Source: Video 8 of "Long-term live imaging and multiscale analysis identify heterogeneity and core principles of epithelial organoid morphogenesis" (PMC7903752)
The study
The authors grow organoids from mouse pancreas and from human bile duct cancer (cholangiocarcinoma) in gel, film them for days by light sheet and bright-field microscopy, and measure behaviour from single cells to whole cultures.

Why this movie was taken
It is an example of nuclear segmentation and tracking in one mouse pancreas organoid, cropped from a culture in a thin plastic-foil cuvette. Cells express the nuclear marker Rosa26-nTnG (grey-white); only nuclei are labelled. Coloured dots, where shown, mark nuclei detected by the software; thin lines are their tracks. The meaning of individual colours is not given. It is a single-panel 3D rendering in a gridded box with axes in µm. View angle and zoom change, so apparent size or shape may change with the camera. Images were taken every 30 min; the excerpt covers the first 10 h of a 6-day recording. Voxel size 1.02 × 1.02 × 2.00 µm.

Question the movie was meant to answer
How do the cells and the overall shape of a freshly seeded organoid fragment behave over the first hours, and how well can single nuclei be followed?

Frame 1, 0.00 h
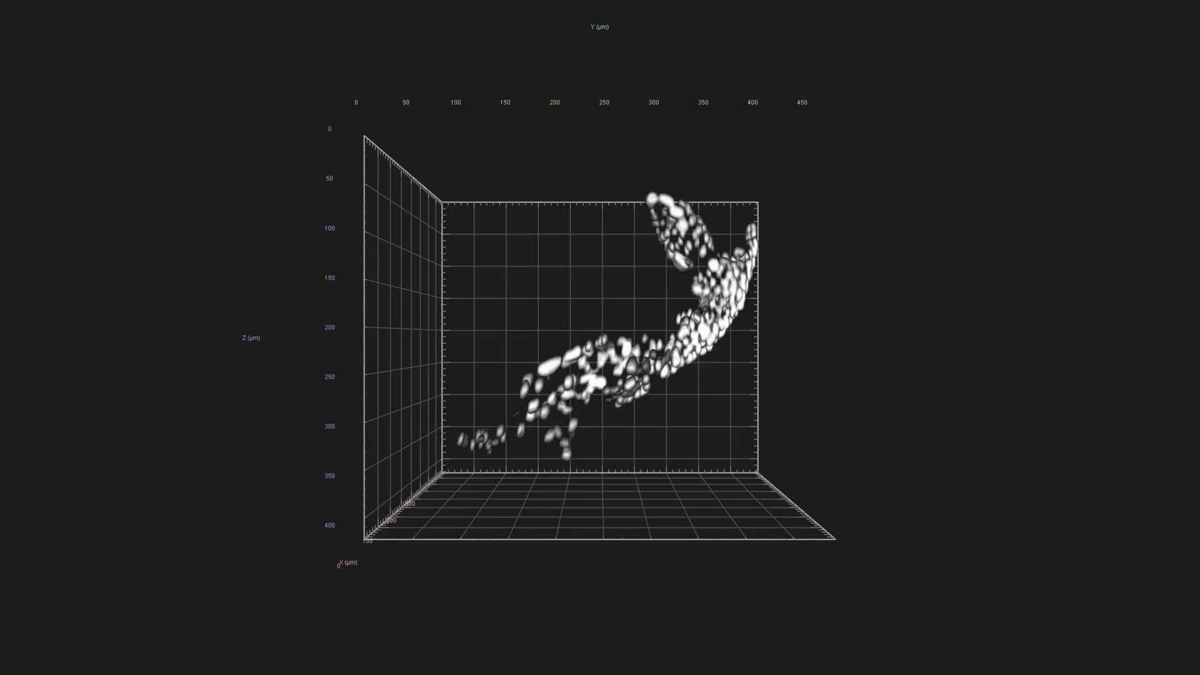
Mouse pancreas organoids are cultures of duct-like epithelial cells that, when intact, normally form a single-layered shell around a fluid-filled lumen. Matrix contact and cell-cell junctions polarise the cells, ion transport draws water into the lumen, and division adds cells to the wall. Passaging breaks these shells, so a seeded fragment must bring its free edges together and reseal before it can hold fluid and swell. The nTnG reporter marks every nucleus, so this recording can follow cell positions and, potentially, divisions, but membranes, junctions and the lumen must be inferred from how the nuclei are arranged.

At the start, the fragment is not a closed sphere. Its nuclei form a bent, band-like strip several hundred micrometres long, probably a piece of torn or collapsed epithelial wall. They crowd together along the bend, either because the tissue is compacted or folded there or because we see the sheet edge-on. Toward one end they thin out into sparse groups, suggesting stretched or frayed tissue. A lobe near the other end looks separated by a gap, though unlabelled cytoplasm could bridge it. The crowded region, where nuclei nearly touch, will be the hardest test for tracking. Whether the strip folds, contracts or closes cannot yet be told.

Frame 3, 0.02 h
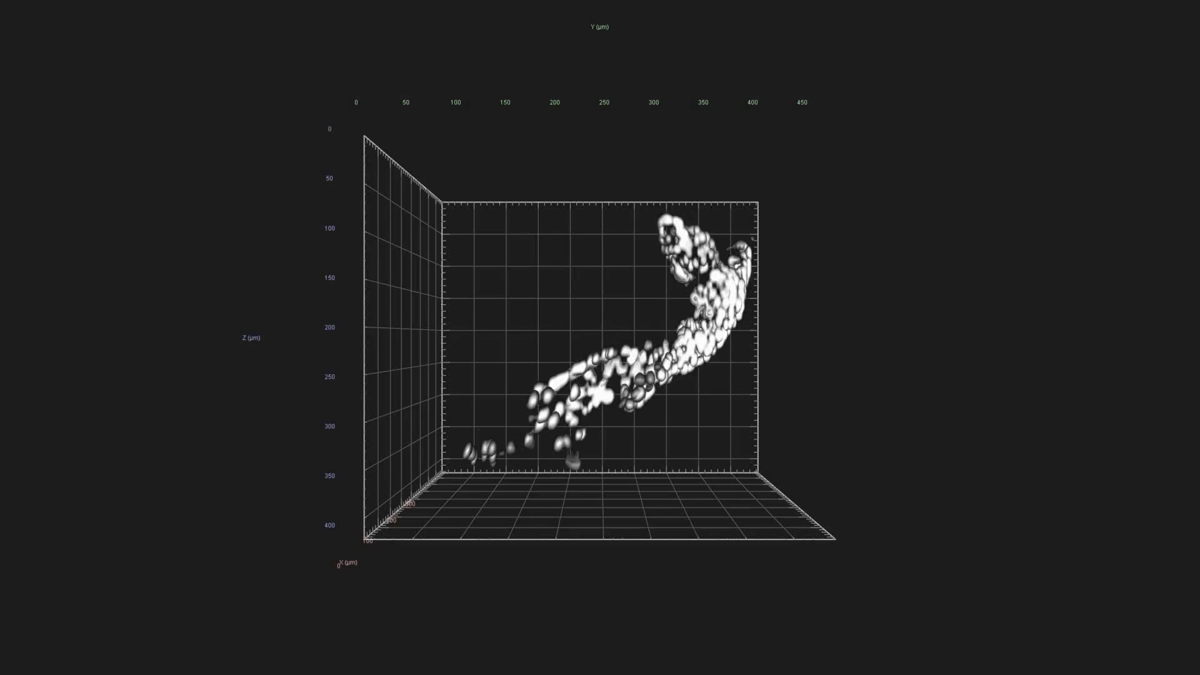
The fragment's upper parts are drawing together: the lobe sits lower and its gap to the main band has narrowed until their nuclei almost meet, while the neighbouring straight tip has curled inward into a hook. The box has not turned, so this is not a change of view. Part of it is a shared downward shift, also seen at the sparse end, which could be settling of the gel or drift. The lobe and tip move farther than the nearby bend, however, so the tissue is also deforming. Actomyosin tension pulling on cells joined by junctions would probably do this; elastic recoil after seeding is an alternative. The approach favours the earlier suggestion that unlabelled cytoplasm bridges the gap, without proving it.

Images were taken every 30 min, so this change probably spans at least one interval, more than the label implies. No division can be identified, and nuclei in the bend merge, which would make following individuals there difficult.

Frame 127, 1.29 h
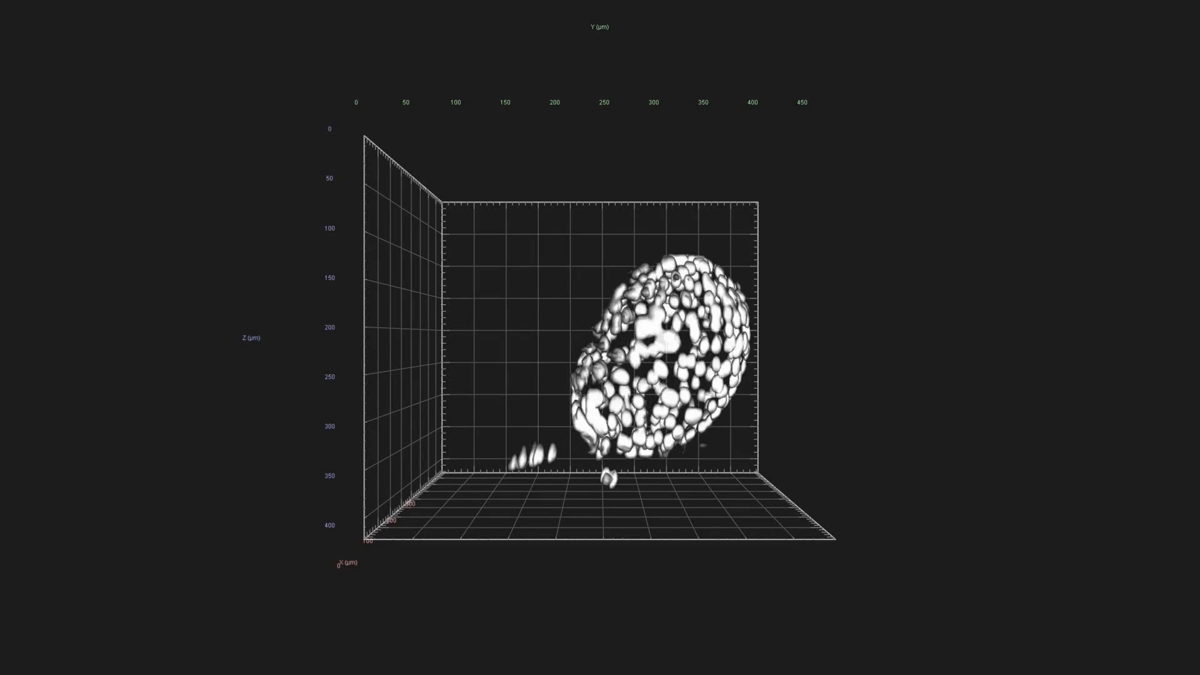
The fragment has contracted into a compact body and then ballooned into a rounded, shell-like organoid. First the lobe merged with the band and the sparse end was drawn in, shortening the strip from about 350 to 240 µm into a bean; this pulling lasted hours and favours actomyosin contraction over quick elastic recoil. The bean began to widen before it was shortest, so swelling overlapped the last part of contraction. It then roughly doubled in width from its narrowest state, its concave side filled out, and the crowded nuclei spread apart.

The edges have probably sealed well enough to hold fluid. In duct-like epithelia, ion channels such as CFTR drive fluid secretion, and pancreatic duct organoids swell when it is stimulated [PMC12897682]; pressure then stretches the wall. Spreading nuclei fit stretching better than growth by division alone. No division is identifiable, but over this many hours unseen ones could add cells. A sheet unfolding to face us could contribute, and a remaining opening may be hidden.

A short row of nuclei and one isolated body, double on several steps, remain outside, probably cells left behind as the tissue retracted. About 33 image steps have passed. At 30 min each that is some 16 h, far longer than the labels suggest and beyond the stated 10 h excerpt; an organoid of matching shape and outlying nuclei in the study's clocked overview movie follows the longer scale. Wider spacing should now ease tracking.

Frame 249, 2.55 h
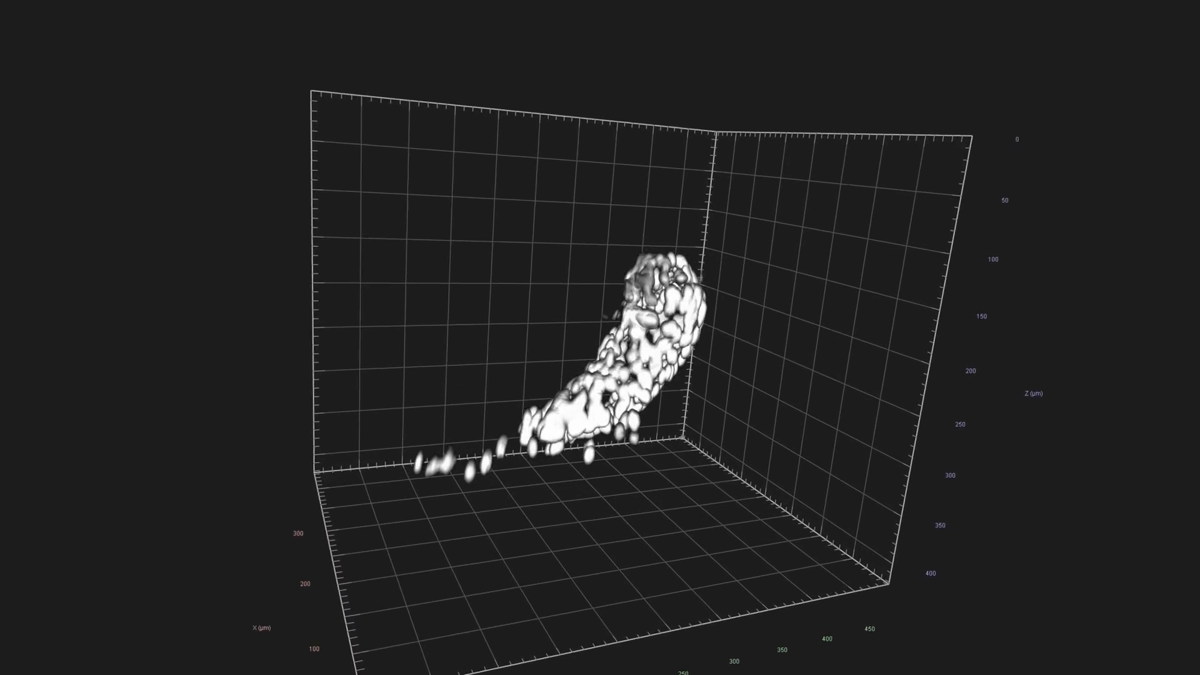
The organoid first keeps swelling: before the view turns, its wall rounds out further, its nuclei spread apart and the concave side all but disappears, which fits continued fluid filling. The shell then seems to shrink back through a bean to a bent, narrow band trailing sparse nuclei.

Rupture and loss of lumen fluid could collapse a cyst, but would hardly restore the same nuclear arrangement. Soon after the peak, the bright central cluster, the crowded lower end and the slanted row of four outlying nuclei closely match their appearance during inflation. The movie is therefore most likely rewinding while the view rotates, so I would not read this as deflation; rotation also narrows the outline.

Elapsed time no longer follows the labels. The peak comes about 39 image steps after the start, close to 20 h at 30 min per step. Near it, the isolated body below the shell separates clearly into a pair. The same body already looked double on several earlier steps, so these are probably two neighbouring cells coming apart in our view and not the products of a fresh division.

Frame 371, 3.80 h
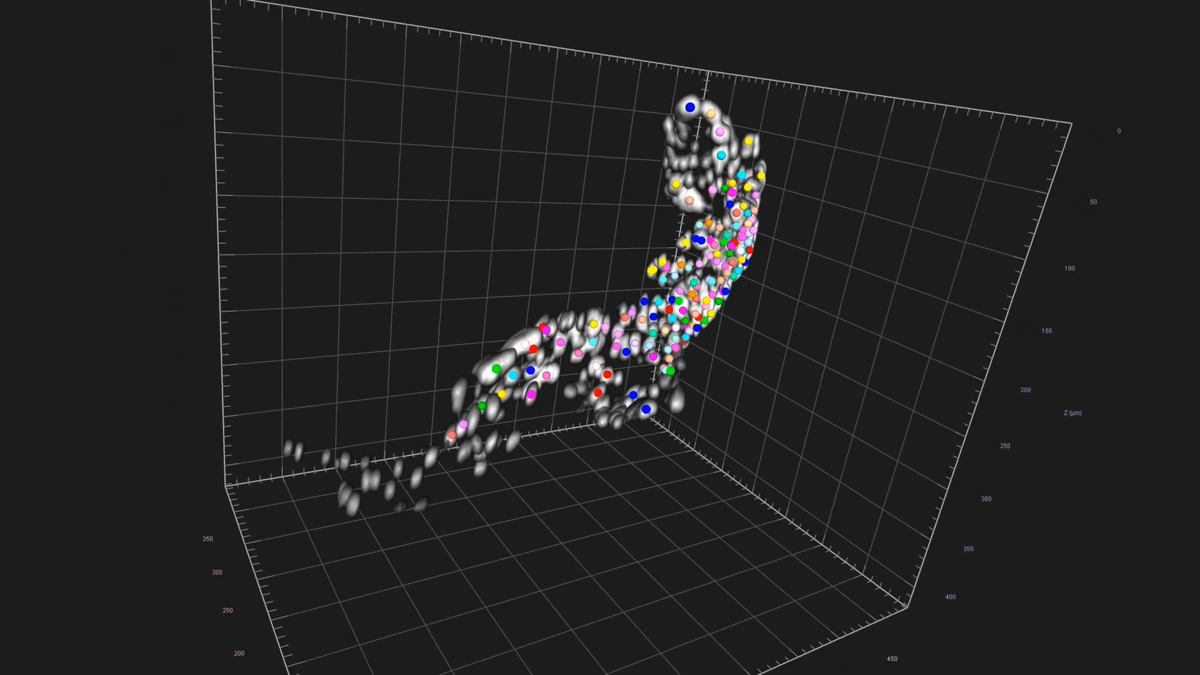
The fragment is back in its open, freshly seeded state, which supports the rewind reading: the band lengthens, its upper end opens into a hook and the sparse tail reappears, reversing the early contraction. The tissue then holds still while the software's dots fade in, so no biological time passes in this second half. The nuclei also look smaller and more separate, but this comes with a rendering change and is not shrinkage or dispersal.

This view shows how open the starting tissue is. The hooked end curves around an empty centre, and the lower part arches over a gap, as expected of a curled, torn wall that has yet to seal.

In the crowded bend, many closely packed nuclei carry separate dots, so detection there is better than I expected. The outlying tail and several dim nuclei carry none, perhaps because of weak signal or track filtering. Without tracks, linking over time remains untested.

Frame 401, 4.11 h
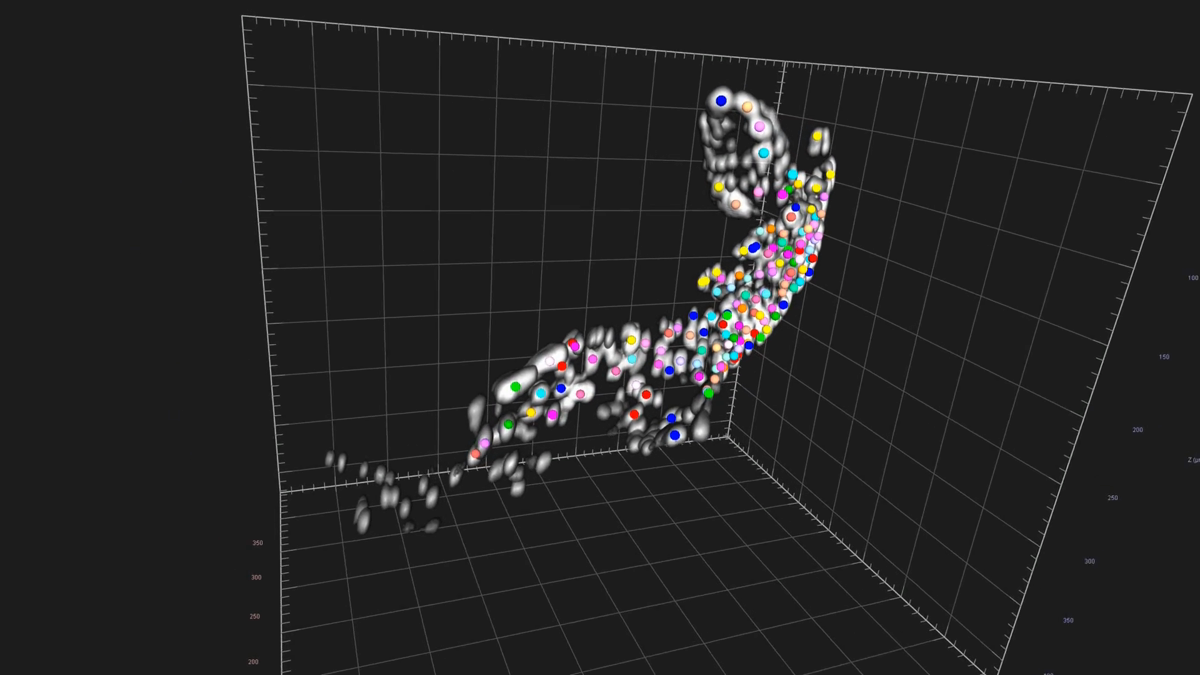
The fragment is still held at its freshly seeded stage. Every dot stays on the same nucleus while the box turns and enlarges, so the widening gaps come from the viewpoint and do not show cells moving apart. No biological time can be read from this stretch.

The turn does reveal depth. The hooked end now looks less like a thin strand and more like a curled sheet or shallow cup: its nuclei ring an empty centre, with a row of small nuclei along the far side. The short tip beside it separates from this ring, so the two are probably distinct torn flaps that overlapped in the earlier view. Such a pocket could already enclose a little fluid, or simply be open; without a membrane marker I cannot tell.

The bend stays densely packed from this angle too, which favours real compaction or folding over a sheet merely seen edge-on. Many nuclei around the cup and tail still lack dots, so detection remains patchy there.

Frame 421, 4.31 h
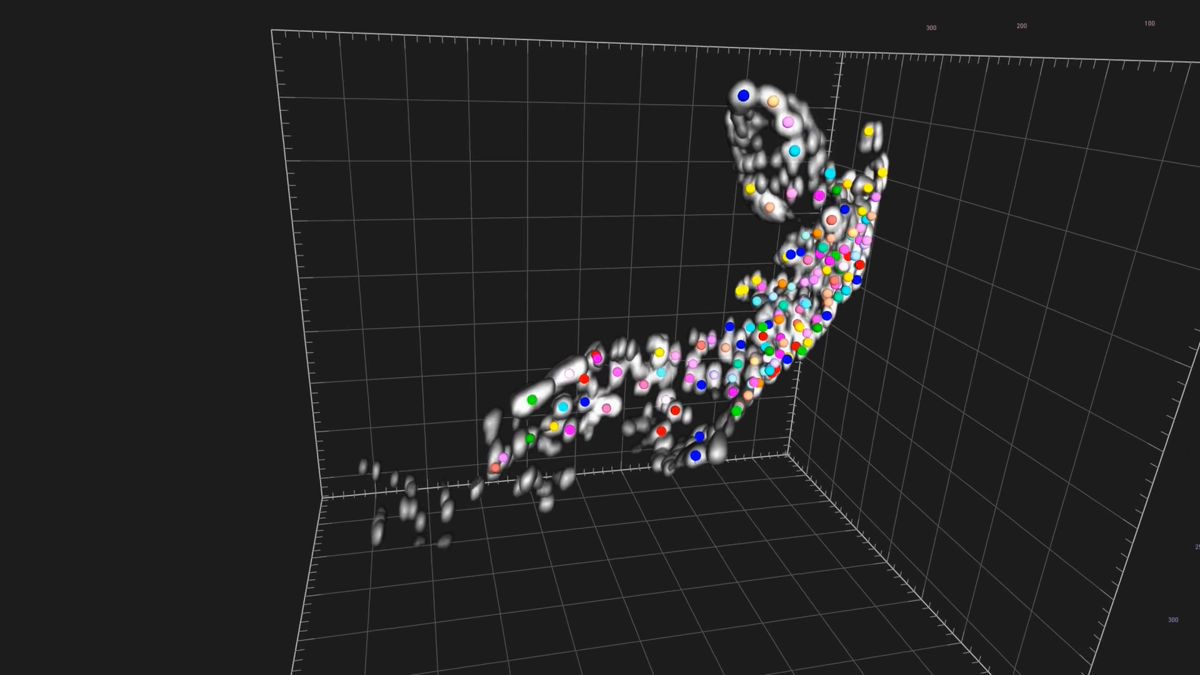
The fragment is still held at its freshly seeded stage: every nucleus keeps its dot and its neighbours while only the view turns, so no migration, closure or division can be read here.

The slightly different angle supports the cup reading. The small nuclei at the back of the curled end now spread into a patch rather than a single row, as expected of a curved epithelial sheet facing its own rim. An open pocket and an already sealed small cyst both remain possible. The lower arm also keeps nuclei along two edges with a sparse space between them, so it may be a trough or flattened tube of the same torn wall.

Many nuclei look elongated in a shared direction, including across the sparse tail. Coarser depth resolution could produce this, so I would not take it as cell stretching. Tracking over time remains untested.

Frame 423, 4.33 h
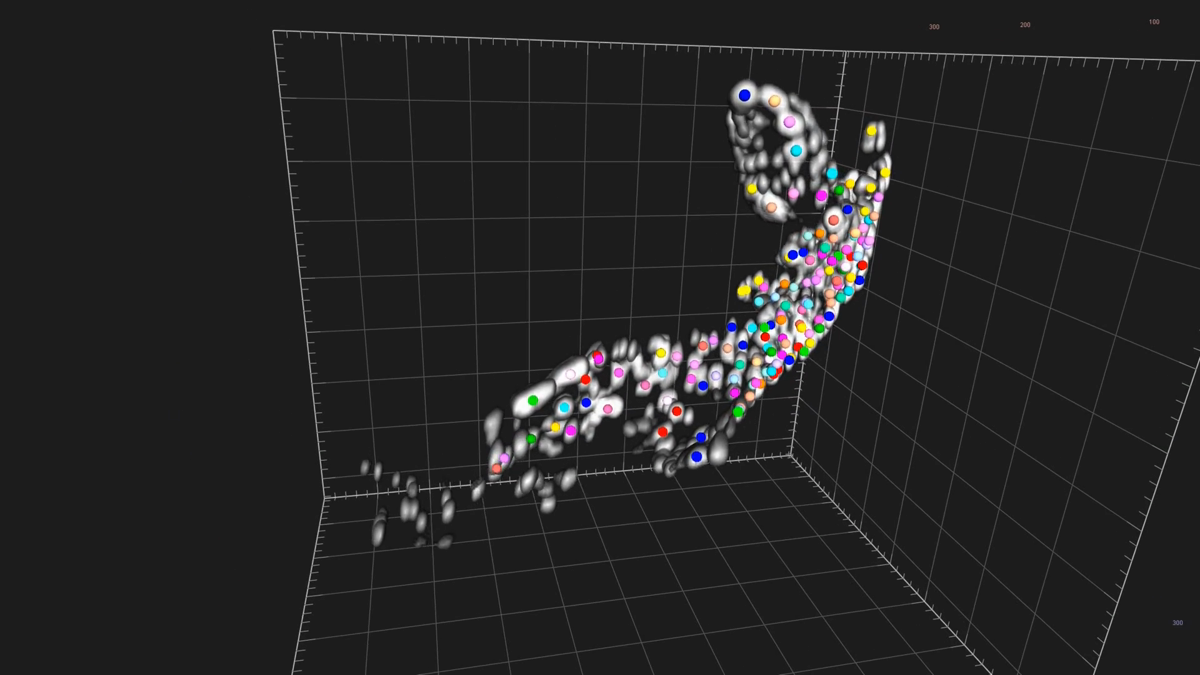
The fragment has not changed: it is still held at its freshly seeded stage, and every nucleus keeps its dot and its neighbours while the view turns very slightly. The cup, the crowded bend and the frayed tail therefore say nothing new about closure, migration or division, and no biological time can be read from this step.

The still tissue does show one limit on following single cells. Near the outer end of the lower arm, two bright bodies are much longer than the surrounding nuclei, yet each carries one dot. They could be nuclei flattened in stretched cells, or close neighbours that the rendering has merged, in which case the software may be counting two cells as one. The nuclear marker alone cannot decide between these. No tracks are drawn yet, so how well nuclei are linked over time is still untested.

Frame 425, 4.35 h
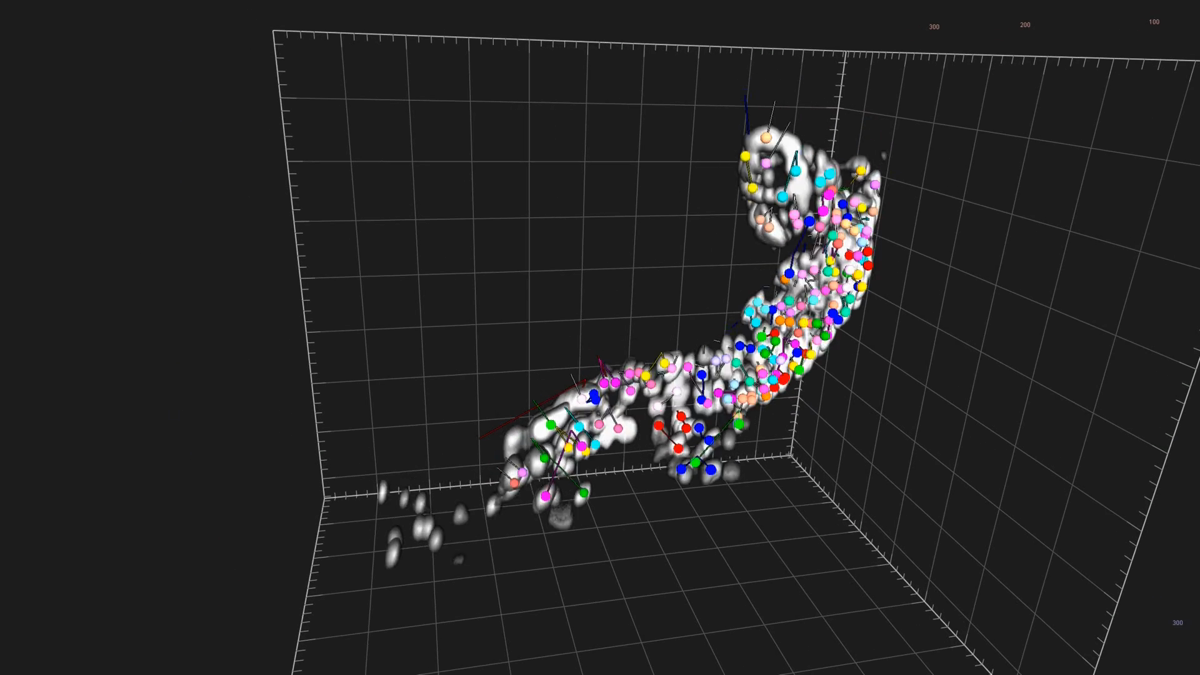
The fragment has started moving again in biological time, and its upper parts draw down toward the crowded bend. This repeats the early contraction seen at the start, now with tracks. The sparse tail and the bend share a small downward shift, probably drift or gel settling, but the cup's top and the short tip move farther. The cup shortens around a smaller opening, and its side nuclei come closer to the main band. This is real deformation, probably actomyosin tension across connected cells.

Short tracks trail upward from the cup, as expected of cells carried together rather than crawling separately. Many single dots have become same-coloured pairs, several joined by V-shaped tracks. So many divisions in about one 30-min step is unlikely; the software is probably splitting tracks where nuclei merge, newly appear or are detected twice. A pair linking cup and bend and a long streak along the lower arm look like mislinks. Most tail nuclei remain undetected, so tracking is plausible locally but not yet reliable for lineages.

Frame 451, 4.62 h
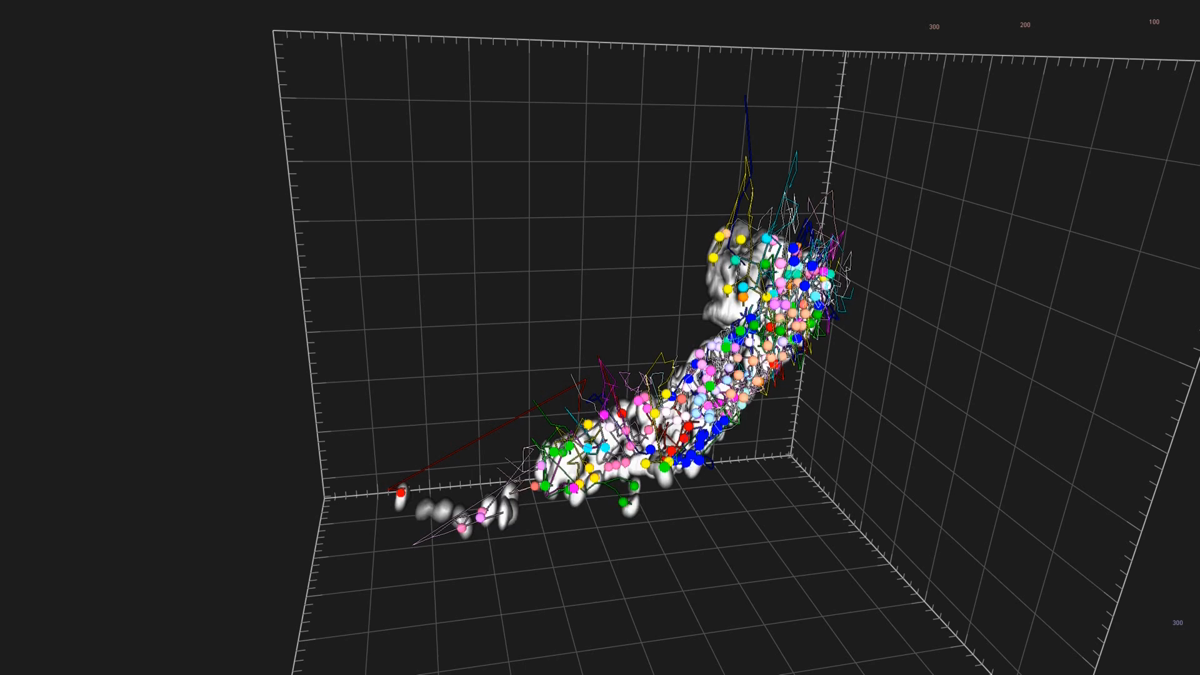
The fragment keeps contracting into a shorter, thicker body, and no swelling is visible yet. Its cup sinks onto the main band and loses its visible opening, the bend straightens, and the hanging piece of the lower arm closes its gap and merges with the band. The view is fixed and the outermost tail nucleus barely moves, so drift cannot explain this. Steady movement over several image intervals suggests actomyosin tension passed between joined cells, bringing free edges together before sealing. Sealing itself cannot be seen.

Most other tail nuclei line up and move toward the body, probably still attached to it; the outermost is left behind, perhaps detached or held by matrix.

Long tracks above the cup show neighbours descending together. In the bend, tracks zigzag, probably because crowded nuclei swap identities. The long streak now clearly looks like a mislink: it joins the arm to that nearly stationary tail nucleus. Same-coloured groups have grown, but I cannot separate divisions from false branches.

